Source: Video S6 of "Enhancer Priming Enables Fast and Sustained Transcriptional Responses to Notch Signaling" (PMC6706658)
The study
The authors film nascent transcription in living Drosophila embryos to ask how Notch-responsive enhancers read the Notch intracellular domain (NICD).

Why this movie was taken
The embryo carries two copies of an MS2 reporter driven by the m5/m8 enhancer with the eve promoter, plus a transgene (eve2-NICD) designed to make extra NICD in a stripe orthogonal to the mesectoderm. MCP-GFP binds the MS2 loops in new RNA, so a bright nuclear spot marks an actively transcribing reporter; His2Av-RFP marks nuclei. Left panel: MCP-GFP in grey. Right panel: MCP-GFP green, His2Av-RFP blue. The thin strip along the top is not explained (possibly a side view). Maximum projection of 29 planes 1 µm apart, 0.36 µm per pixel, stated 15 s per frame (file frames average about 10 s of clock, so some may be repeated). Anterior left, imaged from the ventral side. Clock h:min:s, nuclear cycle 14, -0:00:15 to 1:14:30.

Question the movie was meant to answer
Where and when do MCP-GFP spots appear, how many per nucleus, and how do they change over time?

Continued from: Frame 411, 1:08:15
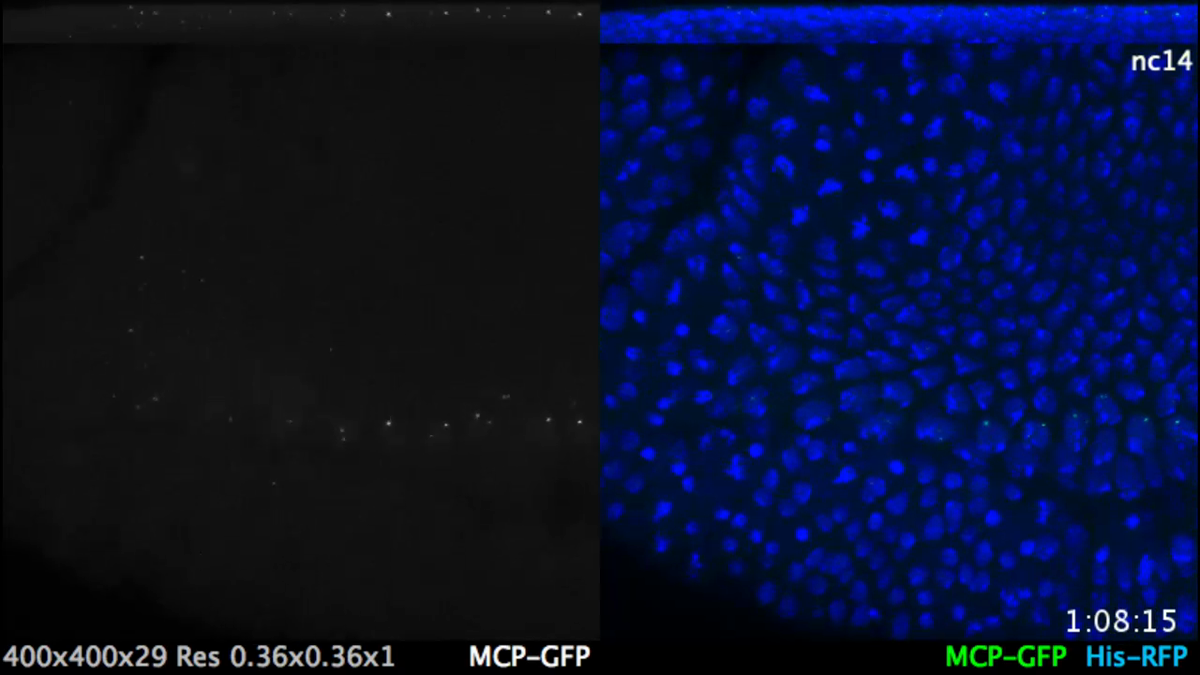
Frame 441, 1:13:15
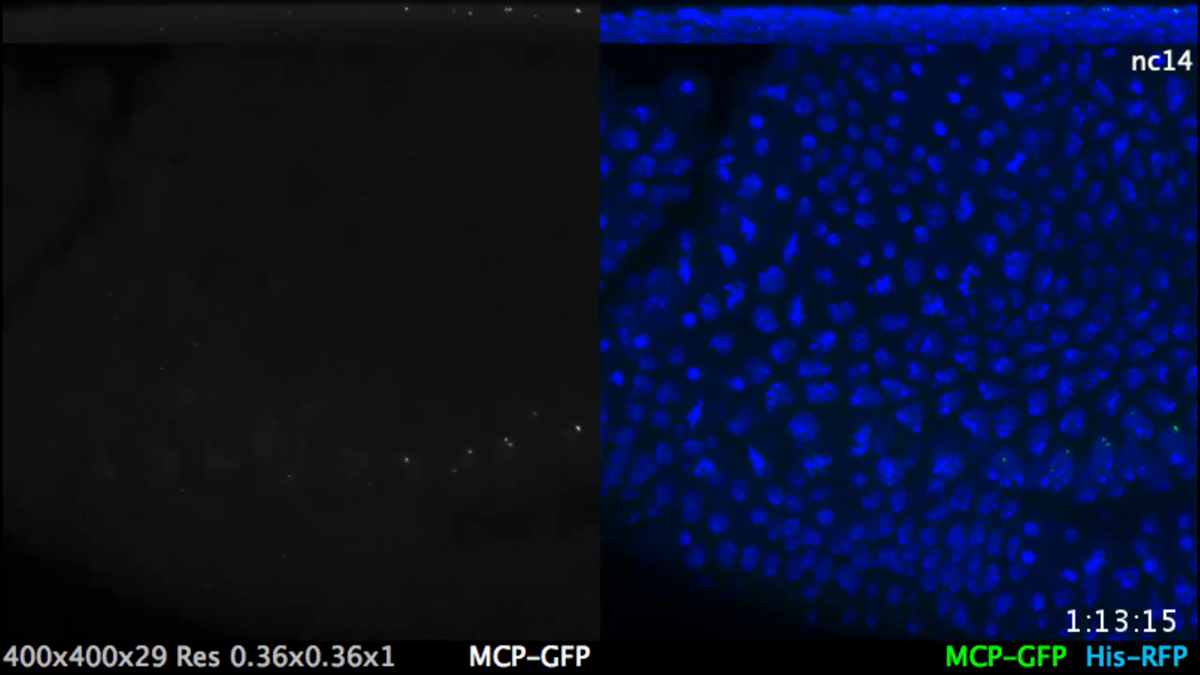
The mesectodermal row is losing m5/m8 reporter activity at its anterior end, probably because its cells are now entering mitosis 14. His2Av-RFP first condenses into a bar in one or two large anterior row nuclei at about 1:10:45, then in several by 1:13:15, and MCP-GFP spots persist mainly in the still-interphase posterior row. Some dark anterior nuclei are not visibly condensed, so prophase shutdown or weakening Notch, Dorsal or Twist input may also contribute. The surviving active nuclei slide about 4–7 µm tailward, consistent with continuing germband extension, while the anterior row bends toward the seam.

The near-flank plates divide into small, round, often paired bodies by 1:09:45–1:10:45, and new bars appear closer to the midline, in the region of the crosswise line. That line is still dotted at 1:09:45, then fades to a few faint specks, supporting mitosis as one end to the weak, presumed eve2-NICD response.

Beyond the seam, a second weak spot joins the first by 1:09:00, but both are nearly gone by 1:10:45, so transcription has not restarted lastingly in those daughter nuclei.

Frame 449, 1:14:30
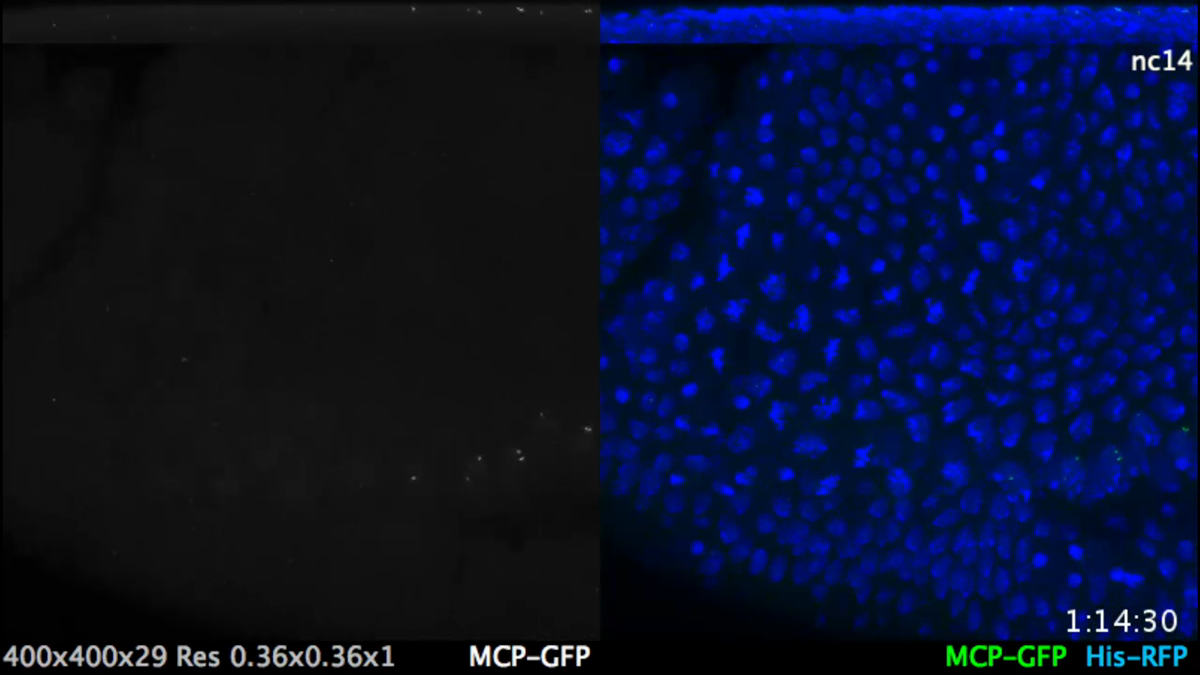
The m5/m8 reporter ends the movie active mainly in the posterior mesectodermal row, where the large nuclei remain in interphase. The same few MCP-GFP spots persist for these 75 s, including close pairs, so some nuclei probably still transcribe both copies. They slide another 2–3 µm tailward, while the anterior active nuclei move about 5 µm toward the seam and the most posterior hardly do, consistent with continuing germband extension alongside uneven closure of the midline.

Mitosis 14 continues through the near flank and anterior row, where His2Av-RFP in more nuclei condenses into bars and irregular clumps, and no lasting row spots return.

The presumed eve2-NICD stripe is not quite over: one faint spot appears by 1:13:45 and stays with an apparently uncondensed nucleus behind the cephalic furrow, with a weaker neighbour by 1:14:15. Transcription there is probably intermittent near threshold as well as interrupted by division.

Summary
Cleaved NICD should activate m5/m8 with Su(H), Dorsal and Twist; Snail blocks it in mesoderm. The reporter stayed essentially silent until about 0:14, although Dorsal and Twist were probably already present, so NICD was probably limiting. A short anterior group along the mesectoderm fired first (0:15–0:21). It spread dorsolaterally into a neuroectodermal patch by 0:30, when a faint line of spots was already reaching farther dorsally at the same level. The rest of the mesectodermal row filled in later, both ahead of and behind this group (about 0:27–0:37), and was nearly continuous by 0:47. The crosswise line, just behind the later cephalic furrow, is probably the eve2-NICD stripe: firm next to the row, sparse dorsally and almost absent in mesoderm. The ventral furrow opened from about 0:42 and brought a second, facing row into view, with its own cluster at the same level; the two sides met at an anterior seam by 0:58:45. The row then lengthened, probably by germband extension. Mitosis 14 began beyond the seam by 0:58:45, on the near dorsolateral flank near 1:03:45 and in the anterior row near 1:10:45, with reporter loss in most dividing cells. By 1:14:30, mainly posterior row nuclei remained active.

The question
Largely answered. Where and when: almost no spots through 0:12, an anterior band at 0:21:00, two facing rows and a cross-band at 0:53:15, an even near row at 0:58:45, and a posterior remnant at 1:14:30. Calling the crosswise activity eve2-NICD rests on its position, on its early onset and on a sister film of another eve2-NICD embryo with the same early patch; there is no NICD label here. By approximate automated counts, one-fifth to one-third of active nuclei show two spots between 0:20 and 0:59 (about 9 of 25 at 0:20:45, 8 of 37 at 0:39:45, 13 of 43 at 0:58:45), and the rest mostly one. Merged alleles and detection limits make these minimum estimates. Individual spots fluctuate; bursting and response strength were not measured.

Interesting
Onset is local rather than graded: the group at the stripe fires at 0:15–0:21, the row on either side 10–20 minutes later. Without added NICD, m5/m8 starts near 30 minutes and fills the row by 35–40 [PMC8543148], and the m5/m8 embryo without eve2-NICD filmed for this study likewise shows only isolated spots before about 0:28. Early ectopic NICD is therefore the likely cause. Per-nucleus onset in siblings imaged identically, with and without eve2-NICD, would test it.

Reporter loss usually accompanies chromatin condensation, and daughter-like nuclei show only two brief, weak spots in the following minutes. But opposite-side nuclei farther posterior went dark by 1:00 before visibly condensing, so falling Notch input or depth also matters. Blocking mitosis 14 in *string* mutants, with deeper imaging, would separate these.

Division begins on one side about five minutes before the other. Two other embryos of the study show a similar but shorter lead of about three minutes, so this may be natural asymmetry exaggerated by an oblique view. Imaging both flanks of several embryos would tell.

